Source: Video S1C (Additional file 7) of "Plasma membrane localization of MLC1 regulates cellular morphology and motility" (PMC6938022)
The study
Mutations in MLC1 cause megalencephalic leukoencephalopathy with subcortical cysts, a rare infantile-onset leukodystrophy. The authors express human MLC1, or versions carrying patient mutations, in COS-7 cells, and also reduce Mlc1 in mouse primary astrocytes, and examine cell shape and movement.

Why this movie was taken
It belongs to a set of four live recordings of single transiently transfected COS-7 cells, expressing GFP alone, wildtype MLC1-GFP, or the patient-derived mutants P92S-GFP or S280L-GFP. This one is P92S. Green is the GFP fused to the mutant MLC1, so it shows where that protein is and which cells are transfected; untransfected cells would not be seen. Single panel. The blue line is not explained in the caption; it is probably the path of the tracked cell, as the authors used manual tracking in ImageJ. One frame every 15 min; the printed clock (h:min) runs from 00:00 to 13:45. No scale bar is shown.

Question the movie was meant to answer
How does a single cell expressing P92S mutant MLC1 move over time, and what path does it take?

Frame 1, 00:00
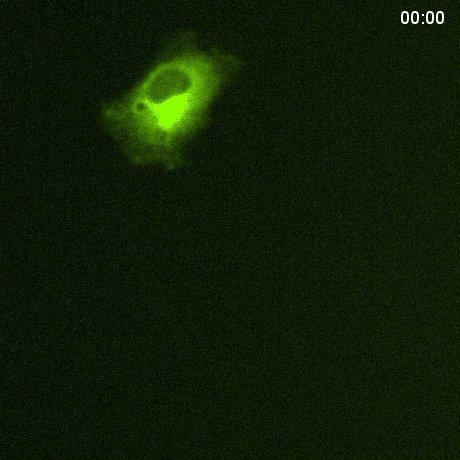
A single COS-7 cell, a fibroblast-like line from monkey kidney, is making human MLC1 with the P92S patient mutation, fused to GFP. MLC1 spans the membrane several times; it is made in the endoplasmic reticulum (ER), passes through the Golgi and normally reaches the cell surface. In the brain it is concentrated in astrocytes, especially where their processes contact vessels and the pia. COS-7 cells crawl by pushing out actin-driven lamellipodia, gripping the substrate through adhesions, and pulling the rear forward with myosin. The experiment asks how a cell carrying this mutant moves, for comparison with wildtype MLC1 and GFP alone.

Most of the mutant protein now sits inside the cell. It is excluded from the oval nucleus, rims it as expected for nuclear envelope and ER, and is packed into a dense mass that abuts one side of the nucleus. That mass is probably Golgi or crowded ER, or perhaps an aggregate of misfolded protein; without organelle markers I can't tell, and overexpression alone could contribute. No sharp surface outline stands out, although widefield-like blur could hide one. The cell is spread, with thin, faint protrusions on several sides and no clearly dominant front, so its direction is not yet set. Untransfected neighbours may lie unseen around it.

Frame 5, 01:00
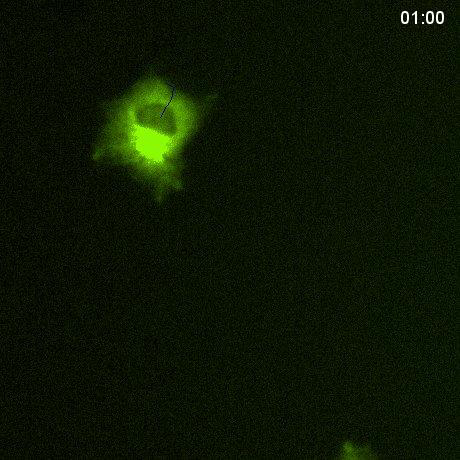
The cell has polarised and begun to crawl, with the side holding the dense MLC1 mass becoming its front. After a small sideways step, its nucleus advances toward that side by most of its own length within the hour. A pointed protrusion grows ahead of the mass by 00:30 and persists in altered form, while the broad extension behind the nucleus draws in, as expected if actin pushes the front and myosin contraction brings up the rear. A lateral extension sharpens to a point and a thin strand remains toward the rear, probably where adhesions still hold the membrane.

The mutant protein stays packed in one mass ahead of the nucleus and moves with it. Many migrating cells place the centrosome and Golgi there, which suits a Golgi location, but an aggregate gathered at the centrosome would look the same. A second expressing cell enters the field, advancing roughly opposite to the tracked cell, so stage drift alone cannot explain the movement.

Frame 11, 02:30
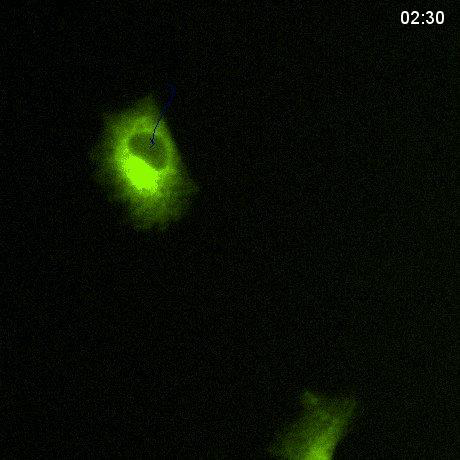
The cell keeps its heading, but its nucleus goes from steady advance to a near pause while the front is rebuilt. Until 01:45 the nucleus moves forward by roughly half its length, and the thin rear strand is gone by 01:15, leaving a smooth rear margin close to the nucleus, as expected when adhesions release and myosin pulls the rear in. The nucleus then barely advances, yet by 02:00 the pointed front protrusions have given way to a broad, faint lamella that persists. Actin probably continues to spread the front while the cell body waits for new adhesions that can bear traction. Small projections reappear at the rear, which tapers by 02:30, so polarity is not absolute.

The mutant MLC1 mass stays ahead of the nucleus and becomes slightly oblique as the nucleus tilts. Dimmer MLC1 extends into the lamella, in ER or surface membrane that can't be separated here. The second cell continues to advance with a widening front, so the pause belongs to the tracked cell.

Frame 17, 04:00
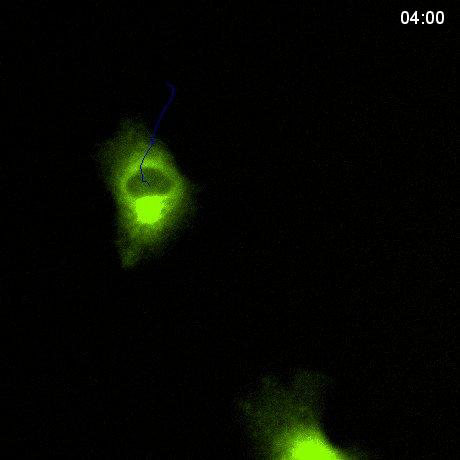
The pause ends: the cell body moves up behind the rebuilt front, then stalls again while the cell loses some of its polarity. Between 02:30 and 03:30 the nucleus advances by roughly two-thirds of its long axis, then barely moves until 04:00. The rear narrows to a point and by 03:15 has mostly drawn in close to the nucleus, as expected if myosin contraction peels old adhesions. From 03:30, however, a broad, faint extension spreads again behind the nucleus, while the front lamella narrows to a tapered tip by 04:00. Protrusion at both ends probably splits traction and slows the cell, though failing front adhesions could do the same.

The mutant MLC1 mass stays ahead of the nucleus, whose facing side becomes flattened, suggesting they press together. Small dark gaps at the mass's edge around 03:00–03:15 may be vacuoles that exclude MLC1. The mass then looks more compact, but saturation hides its interior. The second cell's bright body now enters behind a lobed front.

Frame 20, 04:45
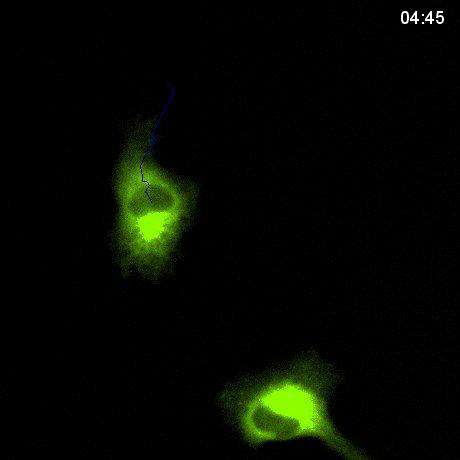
The tracked cell regains its polarity and crawls on slowly, with its nucleus advancing about a third of its long axis in 45 minutes. The tapered front tip gives way to a broader, ragged lamella, after a brief side point at 04:30. The broad extension behind the nucleus narrows to a one-sided tail whose end stays nearly in place as the body leaves it. Actin is probably rebuilding the front while a few rear adhesions still hold, consistent with the earlier idea that divided traction slowed the cell.

The second cell moves faster: its body advances roughly twice as far or more while its leading edge gains little, so the body is catching up with an already spread lamella, and a long tail trails behind. Its MLC1 mass also lies ahead of the nucleus and indents it. Finding this arrangement in both moving cells favours a link to polarity, such as a centrosome-associated site, but doesn't separate Golgi from aggregate. The two fronts face each other without touching.

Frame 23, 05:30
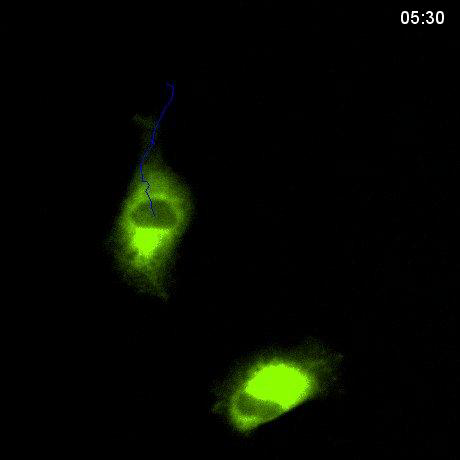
The second cell lets go of its rear: its long tail, still out at 04:45, is gone by 05:00, and the body then slows to roughly a quarter of its earlier pace. Failure of the last rear adhesions probably let stored tension and myosin contraction recoil the tail within 15 minutes, leaving a smooth, taut rear margin. The body does not lurch when the tail goes; it moves about as far as in the 15 minutes before. The tail was therefore probably not a strong brake, and the slowing is better explained by the body having caught up with a lamella that gains little ground. Small projections then form at its side. The MLC1 mass becomes rounder and covers more of the nucleus while the cell's total signal hardly changes, so the recoiled cell is probably thicker rather than richer in protein.

The tracked cell is moving more slowly, its nucleus advancing about a third of its long axis over 45 minutes. Its tail thins to a faint strand whose forked end stays almost in place, so a few persistent rear adhesions could still be acting as a brake in this cell. The front lamella meanwhile narrows to a lateral point from 05:15, and the nucleus stays flattened against the mass.

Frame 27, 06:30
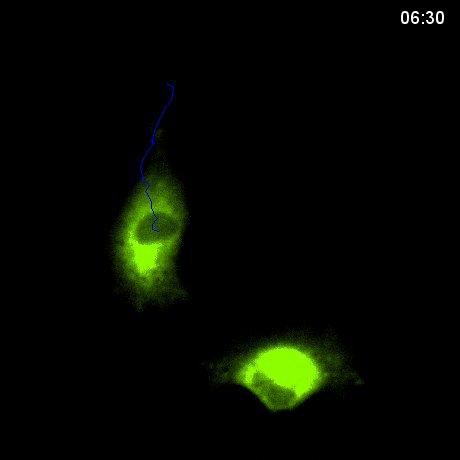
The second cell swings its body into line behind a broad front, so its rear now lies almost directly opposite the mutant MLC1 mass. Until 06:00 it creeps forward with a pointed corner beside its nucleus. By 06:15 that corner has drawn in, and the nucleus has shifted sideways and tilted into the middle of the rear. Local adhesion release probably let myosin contraction recentre it. Thin extensions on both sides now flank the body, joined to it by concave margins, as expected when contractile cortex pulls between adhesions at their ends.

The tracked cell crawls slowly, its nucleus advancing about a third of its long axis in the hour, mostly between 05:45 and 06:15. Its tail loses the fork by 05:45, and the end withdraws after 06:00, yet no snap forward follows. This weakens the idea that the tail was its main brake; slow front adhesion or weak contraction could also limit it. The front broadens and grows two corners but gains little ground, and visible contact between the cells is still absent.

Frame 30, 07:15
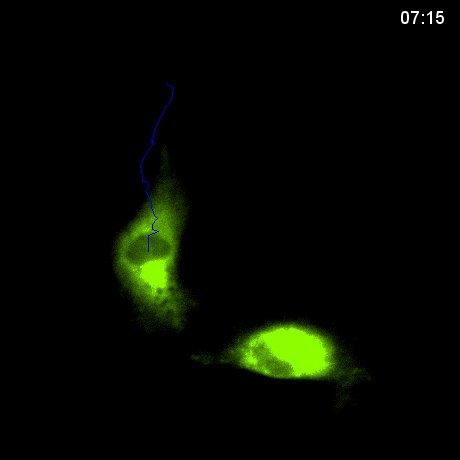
The tracked cell steers toward the second cell and picks up some speed. One corner of its front is lost while the corner nearer the second cell sharpens, then fills in as a narrower lobe that gains ground, so actin assembly has probably become biased to that side. The nucleus first shifts sideways and tilts, then from 06:45 advances by roughly a third of its long axis. The mutant MLC1 mass swings across the nuclear face toward the new lobe, strengthening its link to polarity without separating Golgi from aggregate. Small MLC1-free gaps at its leading edge are again probably vacuoles. The tail tapers and slowly withdraws.

The second cell pulls up its rear, fastest before 06:45, and the bulge holding its nucleus flattens into a smooth margin. Its front gains less than its body, which stretches between two lateral extensions that remain out, probably still adherent. One now ends close to the tracked cell's front, but contact isn't visible, so the turn toward it may be coincidental.

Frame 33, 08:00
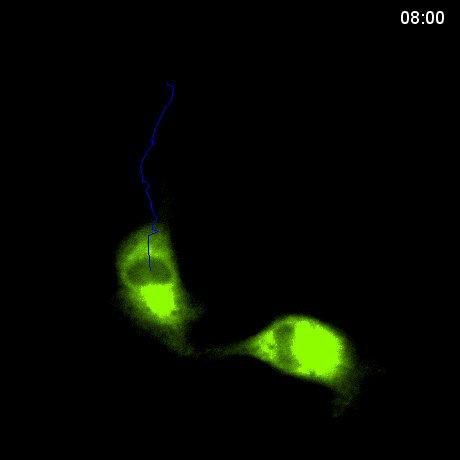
The second cell is repolarising, turning its axis away from the tracked cell. By 07:30 its nucleus has swung from an oblique position at the rear into a band across the body, leaving the large mutant MLC1 mass on the far side. The body then shifts that way and the far extension fills in, while the extension facing the tracked cell thins into a tail-like strand, probably still anchored. The mass again lies on the side of advance.

The tracked cell's front lobe tapers and reaches this strand by 08:00; the tips appear to meet, though blur could hide a small gap. Contact inhibition of locomotion would make a cell turn away, but the turn began before visible contact, so only membrane too thin or dim to see could have triggered it.

The tracked cell's tail withdraws in two similar steps, by 07:30 and by 07:45, leaving a rounded rear. Its nucleus advances by just over half its long axis in 45 minutes, in steps that shrink slightly rather than jump, again arguing against the tail as its main brake.

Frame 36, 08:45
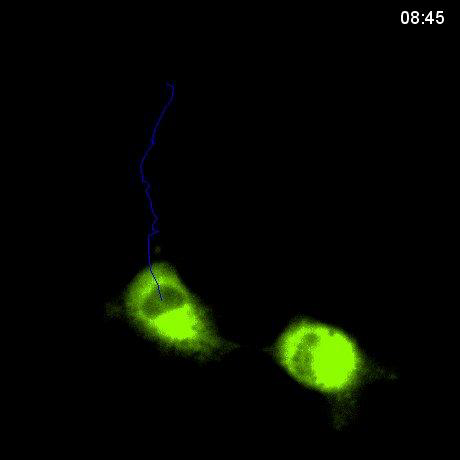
The two cells join briefly and then part. By 08:15 a continuous MLC1-bearing strand links them, so the earlier tip contact was probably real. A brighter bead lies where they meet, and by 08:30 one sits nearer the second cell on a shorter strand. It could be overlapping membrane or a small junction; in astrocytes MLC1 is enriched at cell contacts, but extra membrane alone would explain it. By 08:45 the strand has given way to a gap between two tapered tips, probably pulled apart as the second cell draws in its tail and becomes rounder.

The tracked cell's nucleus advances about 80% of its long axis, in two strides separated by a near pause between 08:15 and 08:30. Its rear tapers, then draws in quickly as the link is lost, leaving a small fragment behind. Its nucleus and mutant MLC1 mass still face the second cell, so contact has not reversed its polarity. The second cell drifts away slowly, with two faint protrusions on its far side.

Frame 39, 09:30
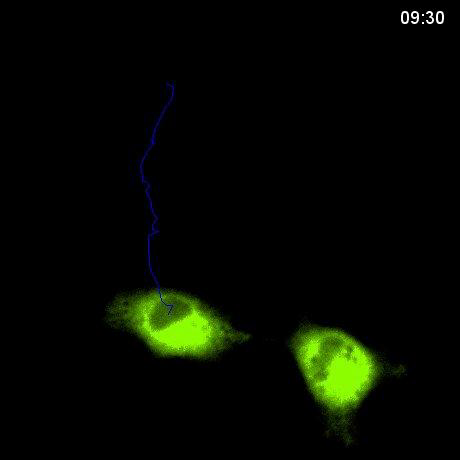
The tracked cell is losing its clear front-rear polarity. Its old rear narrows to a point at 09:00, then draws in sharply by 09:15 to a smooth margin close to the nucleus, probably as the last adhesions there let go. Meanwhile the small side projection away from the second cell fills into a broad extension, leaving the cell elongated between this and its front tip. The nucleus moves only about a third of its long axis, with a sideways step at 09:15, so opposed protrusions are probably dividing traction again. A delayed response to contact is possible, but the front tip still creeps toward the second cell.

The second cell moves away and goes from round to roughly triangular. Its mutant MLC1 mass shifts around the nucleus toward the broader of its two protrusions, again siding with advance. Gaps without MLC1, probably vacuoles, appear beside the mass from 09:15; flattening of the cell may have made them visible. A faint speck persists between the cells, either a left-behind fragment or a tether too thin to resolve, so their separation may be incomplete.

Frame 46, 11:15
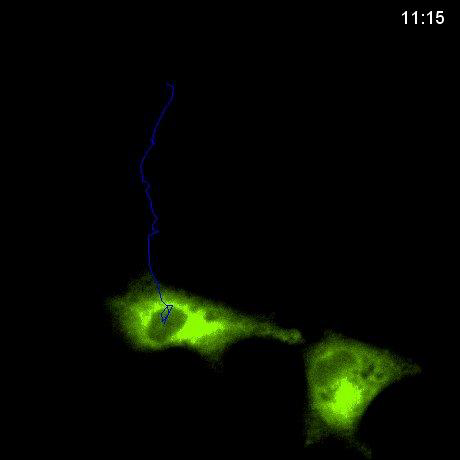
The tracked cell stops making net progress and stretches between opposing protrusions until it touches the second cell again. Its nucleus turns and loops back close to where it began, while the old side extension holds and the front reaches out. A faint strand spans the gap by 10:00, and at 10:15 a thicker process meets the edge of the second cell without a visible gap, though overlap can't be told from adhesion. The contact is brief: by 10:30 the second cell's facing corner has drawn in and the process ends bluntly, with a narrow gap that persists as its tip nearly stalls. The process probably grew along a leftover tether or membrane trail, which fits the earlier speck, though fresh actin-driven growth is possible. Concave margins and a lateral point suggest a contractile cell pulling on several adhesions, and the mutant MLC1 mass elongates toward the process without carrying the nucleus along.

The second cell spreads into a polygon with little travel. Its nuclear outline widens as expected of flattening, but its total MLC1 signal also falls by about a sixth while the tracked cell's does not. Flattening or general bleaching alone would not do that; protein loss or a change of focus could.

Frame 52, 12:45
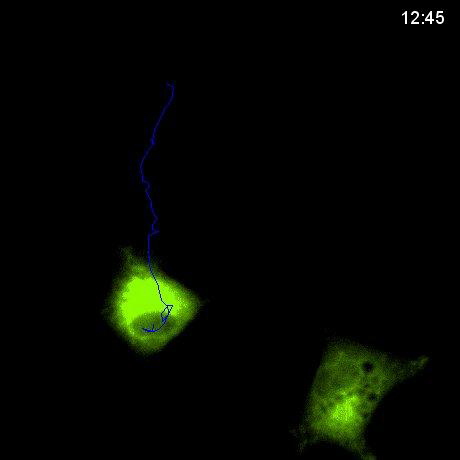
The tracked cell abandons its advance toward the second cell and pulls itself together. The process facing that cell shortens at once, thins to a strand by 11:45, leaves only a short thread by 12:00–12:15, and is gone by 12:30. Its tip adhesions probably let go while myosin drew the membrane in, though a delayed response to contact remains possible. The nucleus shifts away by about half its long axis until roughly 12:15, then edges back. Most compaction follows after 12:15, when the lateral point also withdraws. The mutant MLC1 mass looks larger and brighter, but the cell's total signal does not rise, so it is probably thicker rather than making more protein. The mass moves around the nucleus to the side facing back along the cell's path, where small protrusions persist. This may mark a new polarity axis, but no advance that way is visible yet.

The second cell stays spread with little travel. Its MLC1 mass dims and loosens as a round, MLC1-free vacuole enlarges, and its total signal falls by about a quarter with no growth in area. The tracked cell keeps its signal, so general bleaching is unlikely and flattening alone is not enough. Clearance of mutant protein is possible, as is a shift out of focus.

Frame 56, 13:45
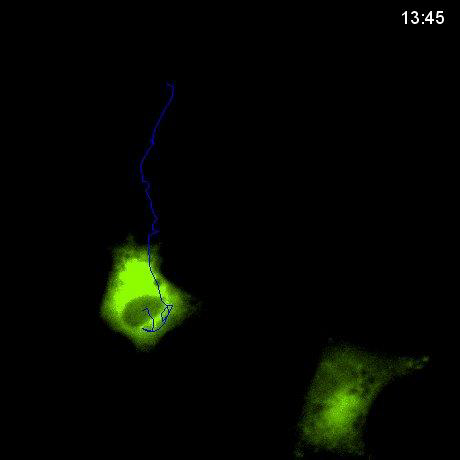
The tracked cell starts to turn back along its old path, supporting the new polarity axis proposed last time. Its narrow leading projection broadens into a ragged lobe, and the mutant MLC1 mass extends into it, probably as actin spreads this side. The nucleus tilts and advances by roughly a third of its long axis, but the opposite margin barely moves and a faint side extension persists. The cell is therefore elongating more than travelling, probably held by rear adhesions. At 13:30 MLC1 signal seems to split the nucleus, yet one oval outline is back by 13:45, so a fold or overlying cytoplasm is likelier than division.

The second cell stays spread. Its large vacuole shrinks from 13:15 and is no longer distinct by 13:30, perhaps by emptying or fusing, although defocus could contribute.

Overall, this P92S cell made a fairly directed run, then stalled and partly reversed; one cell can't show whether the mutation caused this.

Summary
Two COS-7 cells expressing P92S MLC1 crawl by cycles of front protrusion, body advance and rear retraction, probably driven by actin, myosin and adhesion turnover, none of which is labelled. The mutant protein stays mostly internal, rimming the nucleus and packed into a juxtanuclear mass. The tracked cell polarises by 01:00 with this mass ahead of its nucleus. It then advances with pauses when protrusion and body advance fall out of step or oppose each other (near 02:30 and 04:00), and turns toward the second cell around 07:15. The second cell enters from the opposite direction, loses its long tail by 05:00, and repolarises by 08:00. An MLC1-bearing strand links the cells around 08:15 and is broken by 08:45. The tracked cell loses clear polarity by 09:30, loops in place, touches its neighbour again at 10:15, and withdraws the process facing it by 12:30. By 13:45 its mass lies on the opposite side of the nucleus and a lobe spreads back along its old path. The second cell moves away, then spreads, largely stops and loses about half of its MLC1 signal.

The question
The tracked P92S cell takes a slightly winding but fairly directed path until about 09:30, covering roughly five nuclear lengths at about half a length per hour (00:00, 04:00, 07:15 and 09:30). It then makes almost no further net progress: its nucleus loops and ends about two-thirds of a nuclear length from its 09:30 position (13:45). The drawn track follows the nucleus.

The movie answers the path question clearly for this cell, in relative units because no scale is given. In the companion movies, the wildtype MLC1 cell outlines its surface and spikes with MLC1 and barely leaves its place, its track staying smaller than its own body. The GFP and S280L cells travel at least as far as this one. That fits wildtype MLC1 slowing movement and P92S failing to, but with one tracked cell per condition, and a neighbour that may have altered this cell's course, it cannot show an effect of the mutation.

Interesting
1. The MLC1 mass usually lies on the advancing side of the nucleus in both cells, and changes side by 12:45, before the tracked cell's reversal is evident. It may mark Golgi or a centrosome-linked aggregate. The wildtype cell in the companion movie also has a bright central mass, so such a mass need not be a mutant aggregate. The association is fairly sure; its identity and any steering role are not. Test with live Golgi, ER and centrosome markers, and an aggresome marker such as vimentin.

2. The tracked cell stalls after its first contact, and fully withdraws its process only from 11:15, about an hour after the second. This could be delayed contact inhibition or chance; confidence is low. Compare colliding with isolated cells for wildtype, P92S and GFP, with a membrane dye to reveal tethers and hidden neighbours.

3. MLC1-free vacuoles appear in both cells, and one enlarges then disappears in the second as its total signal falls by half (09:30–13:45), while the tracked cell's does not, so general bleaching is unlikely. In other work, disease mutants of MLC1 enlarge endosomes and are partly cleared in lysosomes (PMC8888484), which could link the two, but overexpression, light stress or a focus shift could too. The gaps and dimming are fairly sure, their cause is not. Test with endolysosomal and fluid-phase markers, a lysosome inhibitor, matched expression and lower light.

